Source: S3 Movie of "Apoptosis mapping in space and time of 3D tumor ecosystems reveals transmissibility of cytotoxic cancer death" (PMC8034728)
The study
The authors grow human cancer cells in 3D collagen gel inside microfluidic chips ("tumor-on-chip"), alone or with other cell types or a drug, film them for 2-3 days, and develop software (STAMP) that tracks the cancer cells and maps when and where they undergo apoptosis.

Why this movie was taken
It shows the lung cancer line IGR-Pub cultured alone, the control for co-cultures with T cells from the same patient. No T cells were added here. Single view, transmitted light overlaid with two fluorescence channels. Red: CellTrace Yellow, a live dye loaded into the cancer cells before seeding. Green: CellEvent Caspase-3/7 reporter added to the medium, which lights up when caspases are active (apoptosis); red and green together look yellow. Inverted microscope, 5X objective, 37°C, 5% CO2. One image per hour for 48 h (49 frames). No clock or scale bar is visible in the frames.

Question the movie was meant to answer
How often, when and where do these cancer cells activate the caspase reporter when cultured without T cells?

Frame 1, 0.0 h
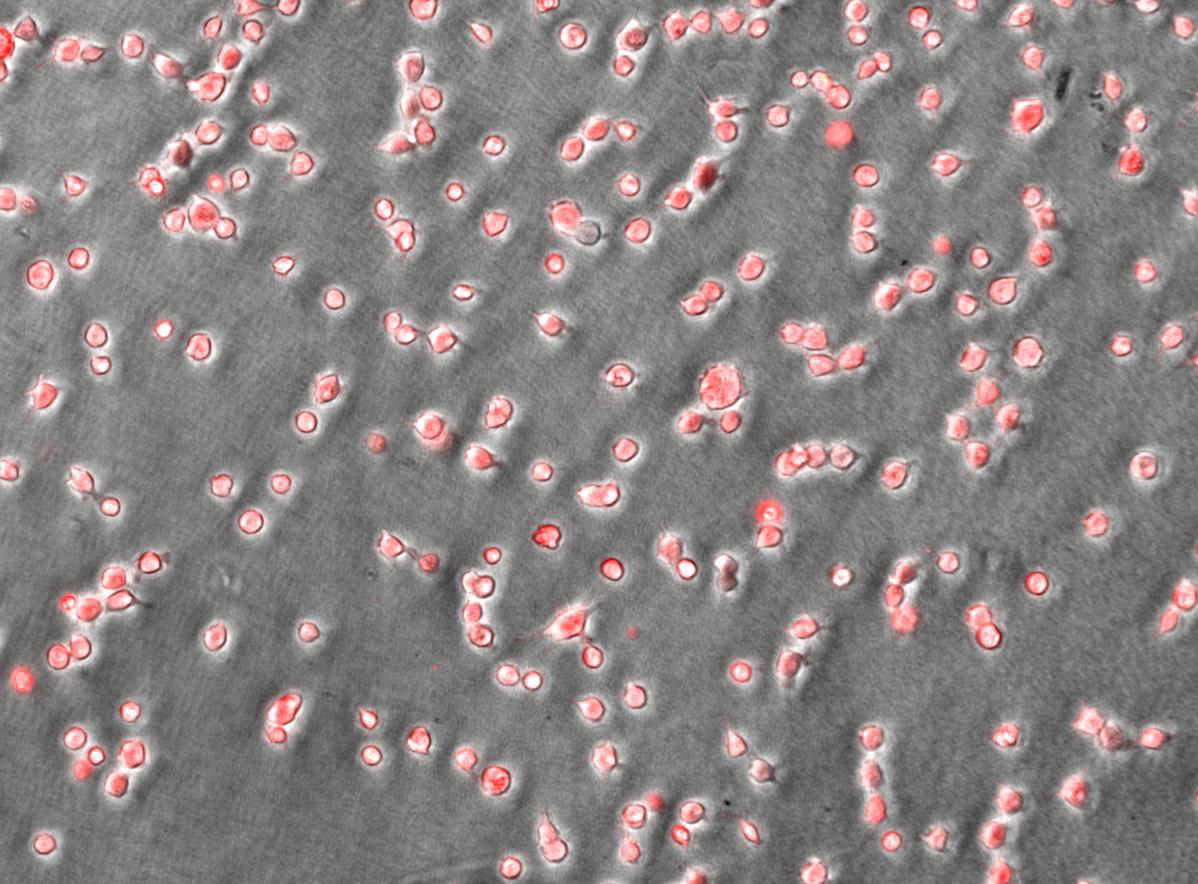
IGR-Pub lung cancer cells have been seeded as a dispersed population in a collagen gel and must now survive, attach and divide without T cells, so any death here is background: spontaneous, or caused by handling and culture. CellTrace Yellow couples covalently to cell proteins, so it marks the cancer cells and should be shared between daughters at each division. The CellEvent reporter is a DEVD peptide linked to a DNA-binding dye. When caspase-3 or -7 cuts the peptide, the freed dye binds DNA and fluoresces, marking the execution phase of apoptosis rather than its trigger.

At the start, nearly all cells carry CellTrace and almost none report caspase activity; only a faint hint of double signal appears in a small group near the upper edge. The population therefore starts largely non-apoptotic, though the reporter would miss necrotic death. Most cells are still round, as expected soon after embedding, but some have tapered ends or short protrusions, suggesting that they have begun to grip the matrix. They sit singly, in pairs or in short chains, and blurred labelled cells lie at other depths in the gel. Size varies widely: one cell is several times larger than its neighbours, possibly polyploid, or a tight cluster.

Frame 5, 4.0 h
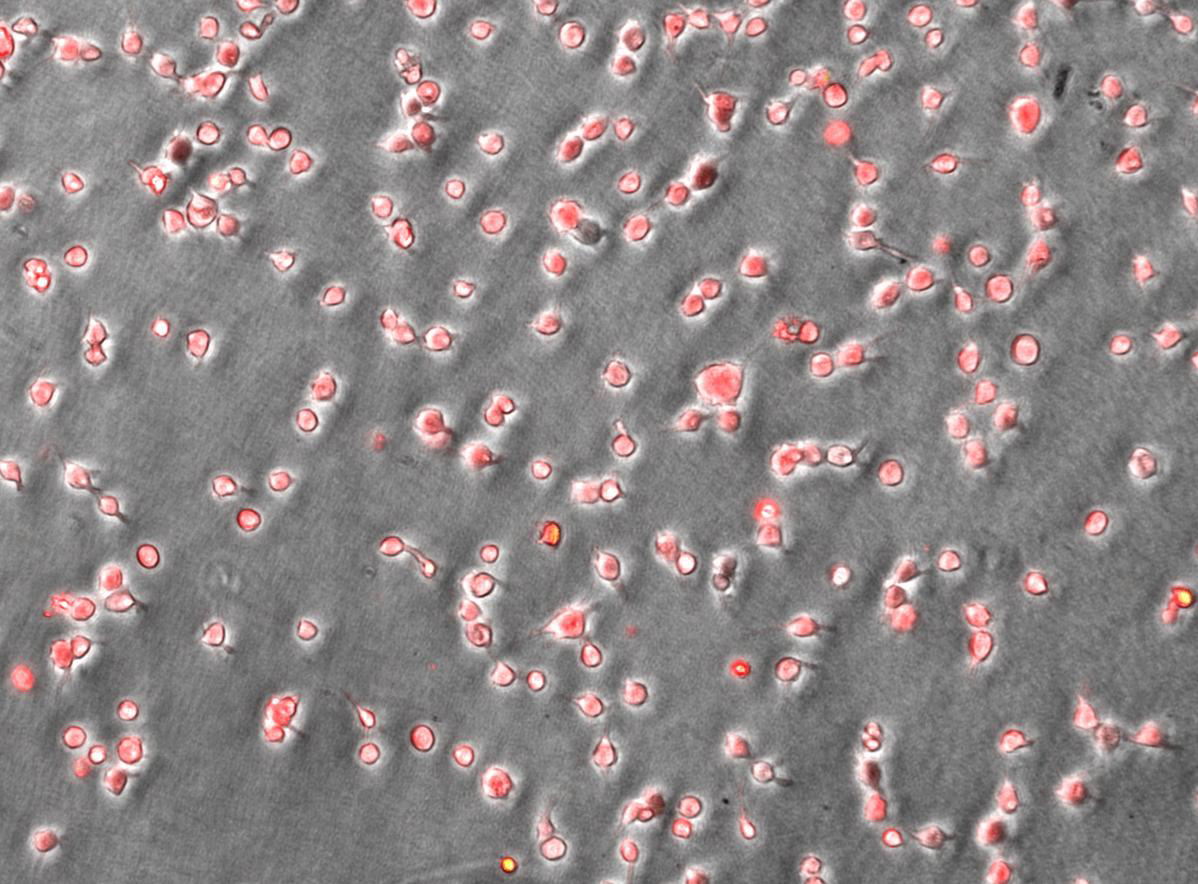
A small, scattered fraction of the cells enters apoptosis while most stay viable and begin to engage the matrix. Three well-separated cells become clearly reporter-positive and a fourth faintly so, roughly 2% of those in view, and caspase activity does not visibly spread to their neighbours. Without T cells, this early death is background, probably delayed damage from detachment, dye loading or embedding; the centre-field cell was already compact and CellTrace-bright at 0 h, so its death programme began before filming.

In the bottom-edge cell and the small isolated cell below the field's centre, the order is clear: the body shrinks and CellTrace brightens within 1-2 h, and the reporter begins to rise about two hours later. Shrinkage probably concentrates the protein-bound dye, while the reporter lags because cleaved dye must build up on DNA. Reporter onset therefore slightly postdates commitment to death.

Several other cells become lobed without reporter signal. One round cell at the left edge cleaves into rounded lobes at 3-4 h, which looks more like division than blebbing. Many survivors extend thin processes, some several cell diameters long, consistent with adhesion and probing of the collagen.

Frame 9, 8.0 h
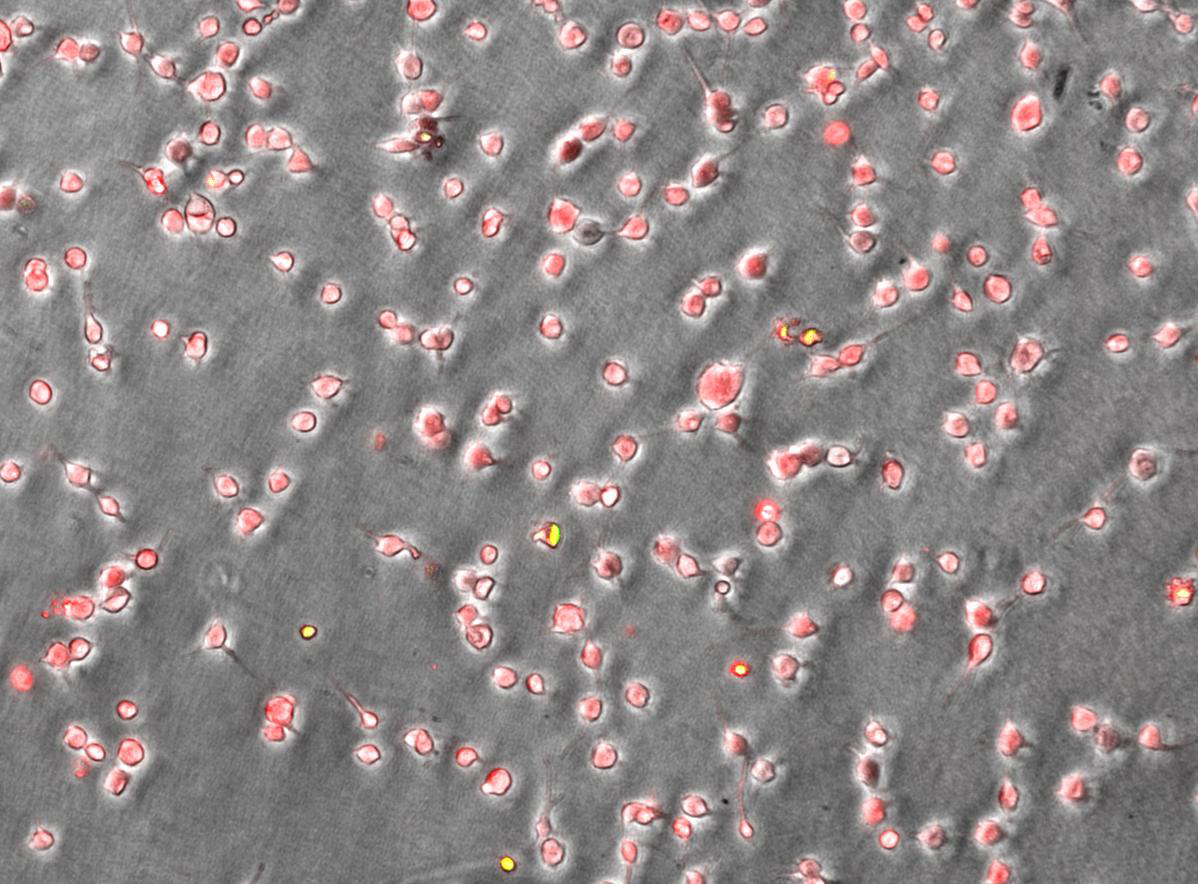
The population is both dying and dividing. About four more cells become clearly reporter-positive, while at least five reporter-negative cells round into smooth spheres and within an hour show two similar lobes, probably completing mitosis. In the lower left, one such cell is spherical at 4-5 h and two apposed daughters at 6 h. Culture in the gel therefore does not stop the cell cycle.

The isolated cell in the sparse lower-left region looks normal until 6 h, shrinks with concentrated CellTrace by 7 h and is reporter-positive at 8 h, so visible execution can take two hours or less. Two touching cells right of the upper centre also turn positive at 6-7 h; the first fragmented at 4 h, the second shrank at 5 h. Their closeness could reflect shared damage or kinship; one pair does not show spread. In the centre-field cell, the reporter settles into a bright crescent, probably cleaved dye on condensed chromatin, while the right-edge cell sheds fragments and its reporter falls by about half.

Rounding alone does not predict death: the spread cell below centre rounds at 6 h, blebs at 7 h and partly respreads by 8 h, still negative, perhaps after a mitosis without clear daughters. Other survivors elongate or extend processes.

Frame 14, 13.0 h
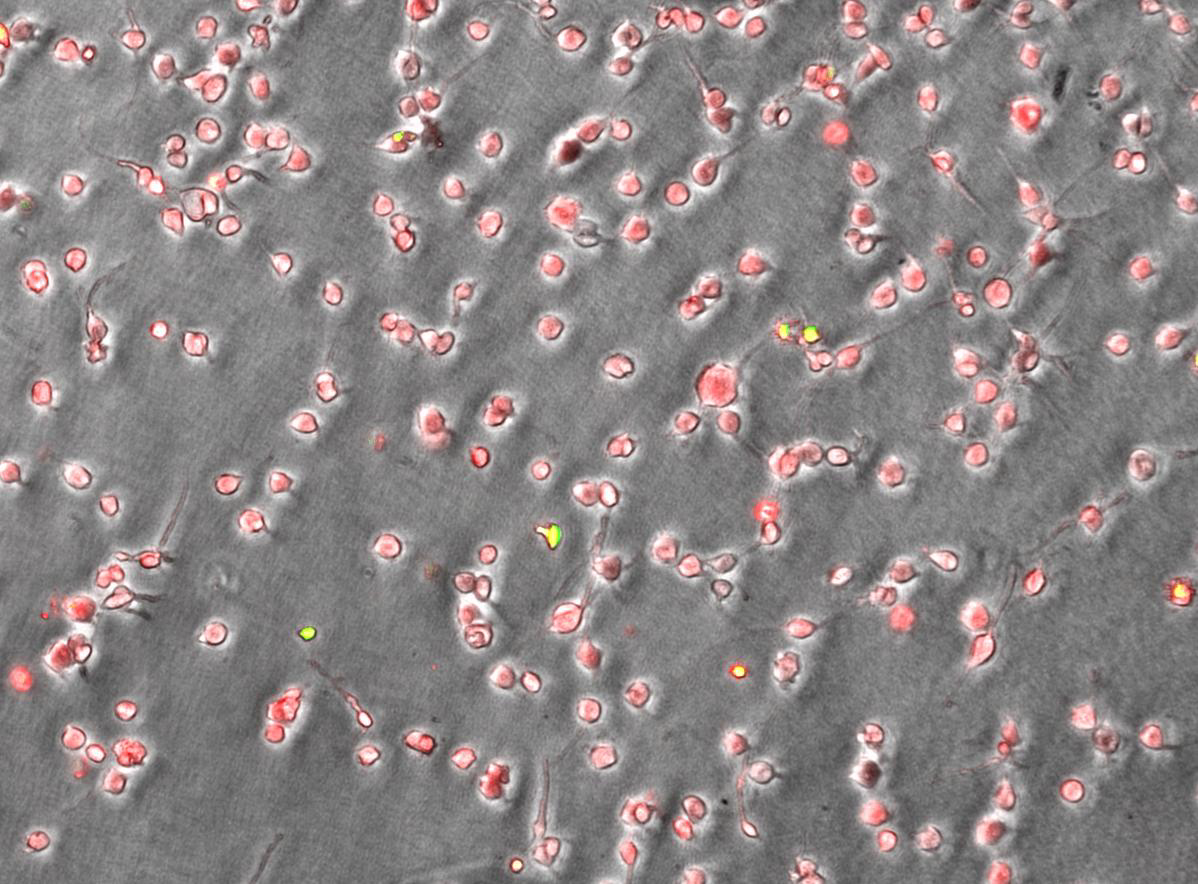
Background apoptosis stays rare while division continues. I see only about two new reporter-positive sites, one at the top-left corner and a faint one at the right edge, whereas at least seven reporter-negative cells round up and become two lobes or two cells within an hour. Some lobed cells are therefore mitotic rather than dying, although one left of the lower centre becomes irregularly lobed from 10 h and stays ambiguous. In some others the lobes soon merge in outline, through overlap or incomplete cytokinesis.

In the upper clump, the dying cell's bright body is gone from its place at 9 h and one appears against a spread, living neighbour. This is probably displacement or uptake of an apoptotic body, not a second death.

The bottom-edge corpse keeps both signals to 10 h, then loses most of them by 11 h, probably because its membrane ruptures and dye escapes, so counting positive cells at one time would underestimate deaths. In the isolated lower-left cell, the reporter nearly doubles from 8 h while CellTrace stays level; in the touching pair it also rises much faster than CellTrace changes. Cleaved dye is thus still accumulating, with little visible loss of protein-bound label.

A spread cell left of centre shrinks and brightens in CellTrace between 12 and 13 h, so it may turn positive next. One lower-left survivor withdraws a long process and rounds without caspase signal.

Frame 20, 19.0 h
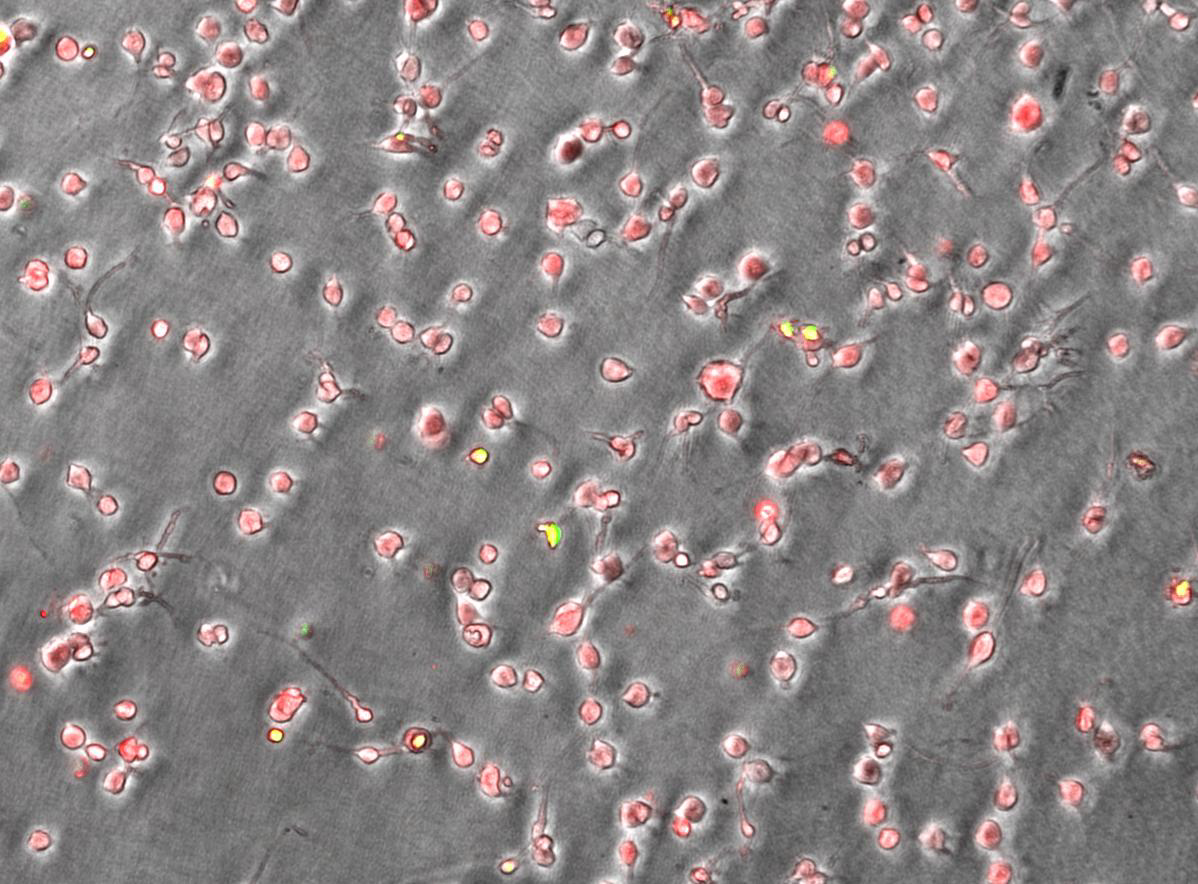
Background apoptosis continues at a low, scattered rate: four cells become clearly reporter-positive, plus a weaker one at the upper edge, while most stay negative. The shrunken, CellTrace-bright cell left of centre turns positive by about 15-16 h, as predicted, so shrinkage again precedes visible caspase activity. A small upper-left cell is slower: compact since 11 h, it reports only from 16-17 h. Two cells in the lower left turn positive by about 16 h. One is a member of the touching pair born from the 5-6 h division; its reporter-bright core becomes ringed by its reporter-negative sister, which is probably wrapping or engulfing it.

Older corpses lose their signal. The isolated lower-left cell loses reporter and CellTrace together at 14 h, only about six hours after turning positive, and the small one below centre fades at 15 h. Cleaved dye is therefore retained only for a time, while the central corpse and touching pair remain bright.

Division continues: right of upper centre, one cell is a smooth sphere at 15 h and two similar, smaller, reporter-negative cells from 16 h, and at least four others split likewise. Two right-hand cells collapse by 19 h without clear reporter signal, either early apoptosis or caspase-independent death. Other survivors branch and extend into the matrix.

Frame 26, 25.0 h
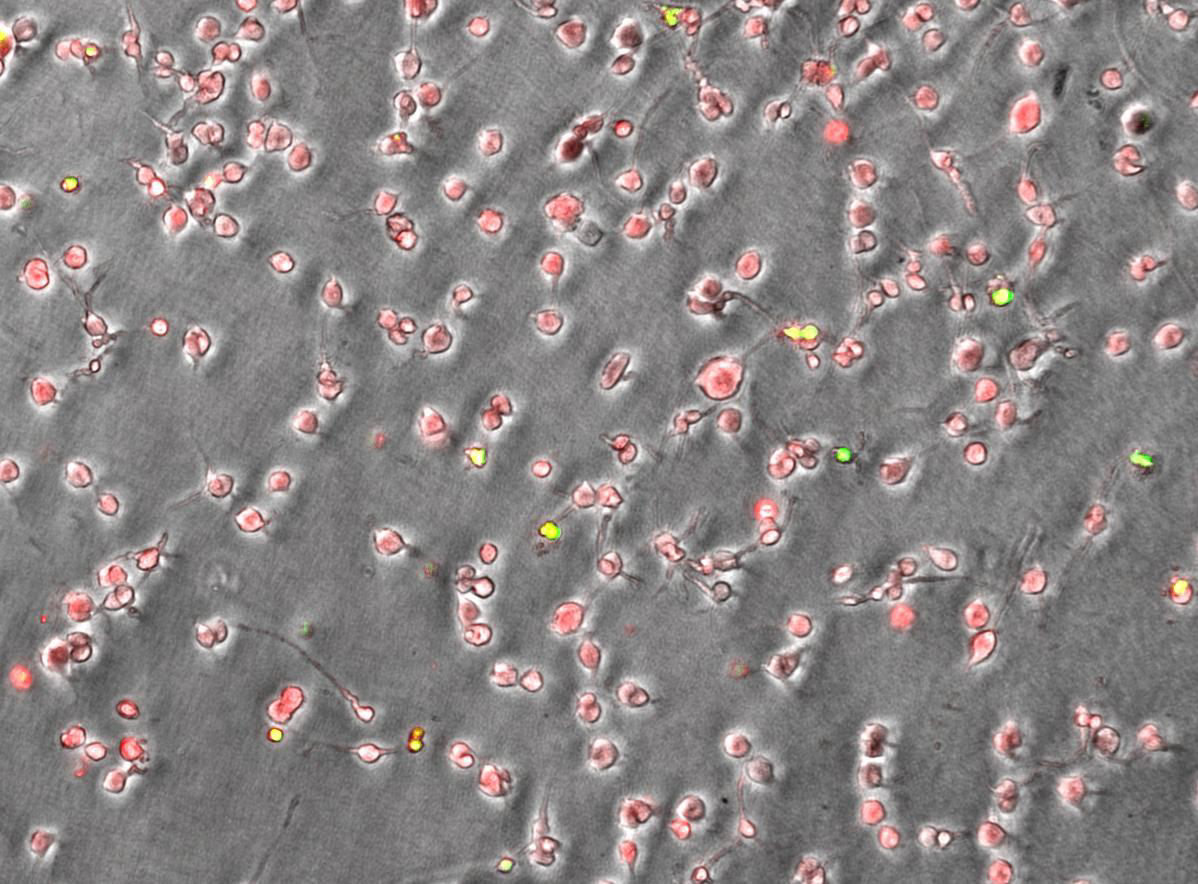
Background apoptosis stays low, with five more cells becoming reporter-positive while most remain negative. The two right-hand cells that collapsed by 19 h show reporter signal by about 20-21 h, so the collapse was early apoptosis rather than caspase-independent death. In both, the reporter soon outshines CellTrace mainly because it keeps rising in cells that carried little CellTrace; the label itself falls only slightly. Neighbours touching the more central one stay negative, giving no sign of spread there.

A round cell farther up on the right turns positive at about 22 h and becomes reporter-dominated within an hour or so. One in the upper left is shrunken, CellTrace-bright and already reporting at 23 h, so both steps can fall within one hour.

In the lower-left pair, the sister that surrounded the reporter-positive cell collapses at 23 h with concentrated CellTrace and gains reporter at 24-25 h. This is a second death about eight hours after the first. Shared inheritance is likely; elsewhere, sister leukaemia cells under a drug die at correlated times [PMC6303304]. Damage from contact with the corpse remains possible.

At least eight other cells round and split in two over these hours, so division is at least keeping pace with death. Near the older touching corpses, a survivor extends a long process. A large upper-right cell darkens with only faint reporter; its fate is unclear.

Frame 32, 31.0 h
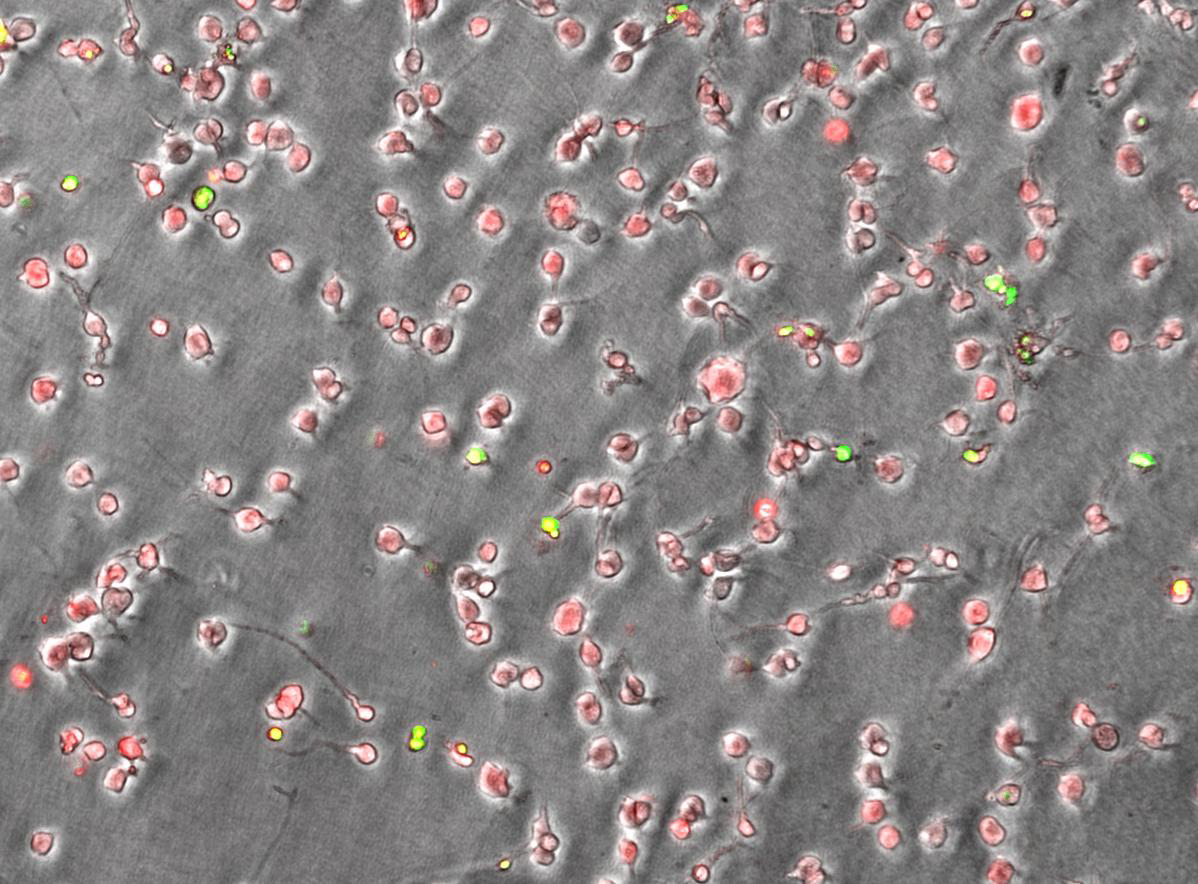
Background apoptosis picks up: about eight cells become clearly reporter-positive and a few others gain weak or punctate signal by 31 h, while most remain negative. On the right, one rounded cell shrinks at 26 h, starts to show reporter at 27 h and is clearly positive by 28 h. A spread cell farther up collapses by 28 h, turns positive at 29 h and is in fragments by 31 h. In the upper-left clump, a large cell contracts with concentrated CellTrace at 28 h and is positive an hour later. The dark upper-right cell shrinks around a small reporter-positive spot by 27-28 h, so it was dying.

In the upper left, a newly divided pair collapses at 27 h, about two hours after separating, and shows reporter from 28-29 h. This suggests death after a faulty division, although most of the eight or more other dividing cells leave reporter-negative daughters.

The lag is not fixed: a cell near the centre is shrunken and CellTrace-bright by 27 h but shows only weak signal at 31 h, perhaps from slower caspase activation.

The long-lived touching corpses now separate into smaller bright bodies beside a reporter-negative cell. The right-hand body comes to lie within that cell's outline, so engulfment is likely, though overlap in depth is possible. Neighbours of dying cells mostly stay negative.

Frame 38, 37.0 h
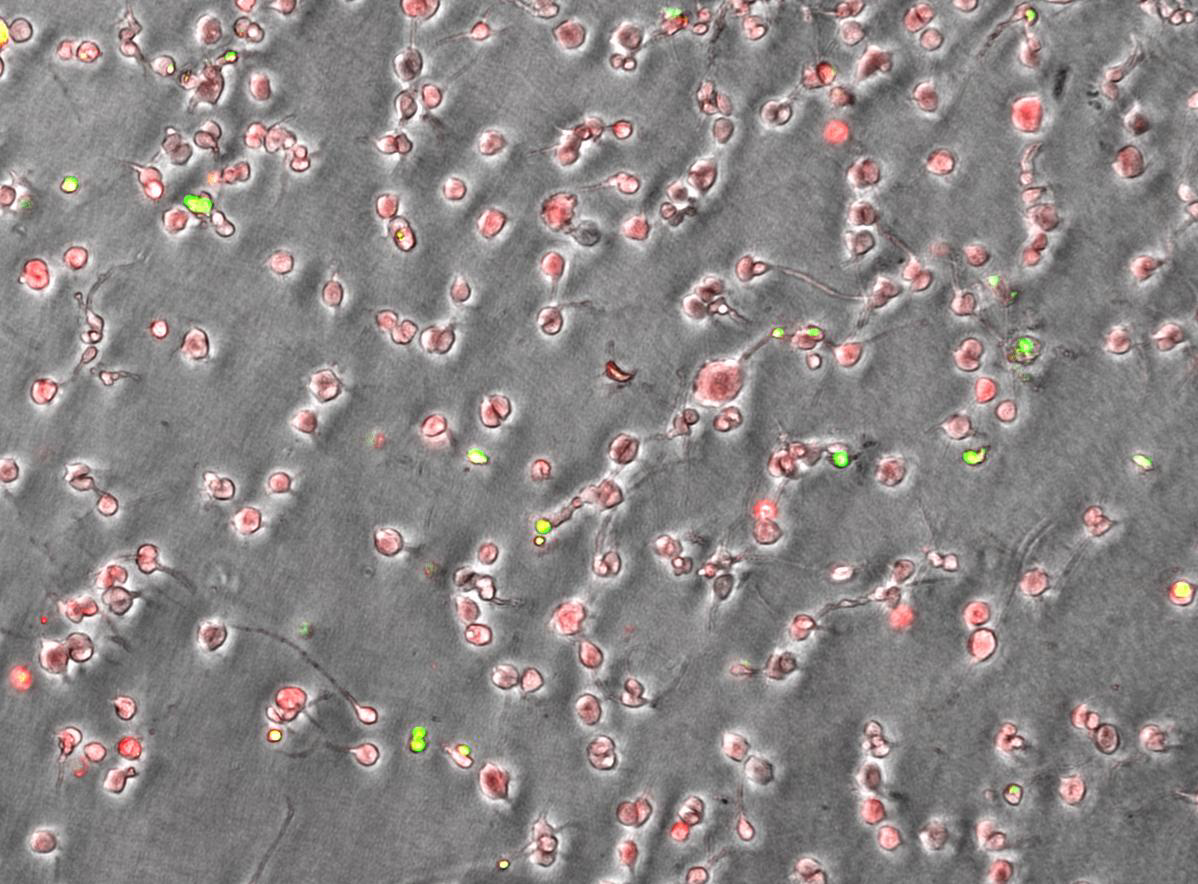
Background apoptosis does not keep rising: I find no clear burst of new reporter-positive cells, so the earlier pickup was short-lived. Most change is in cells already dying. The fragmented, positive cell at right gains nearly threefold in reporter, one at lower right strengthens by 37 h, and the punctate signal in several others fades.

A spread cell left of the giant cell rounds by 31-34 h, collapses at 35 h and is a dense crescent with concentrated CellTrace by 36-37 h, still reporter-negative. It has probably just entered apoptosis, with reporter signal to follow. The slow, shrunken cell near the centre peaks weakly at 34 h, then loses reporter and swells into a pale, lobed body by 37 h while keeping its CellTrace. Simple rupture should release both labels, so it may be fragmenting or recovering; cells can survive executioner-caspase activation in other systems [PMC9942801].

The fragmented cell at upper right loses most of its reporter between 33 and 34 h, suggesting abrupt dye escape or dispersal of its fragments.

Survivors keep engaging the matrix and at least four divide. The giant cell's process, which has reached toward the touching corpses since the first hours, thickens as one apoptotic body comes to rest on its tip at 33-34 h. Another cell sends a long process toward its neighbours. Both remain reporter-negative.

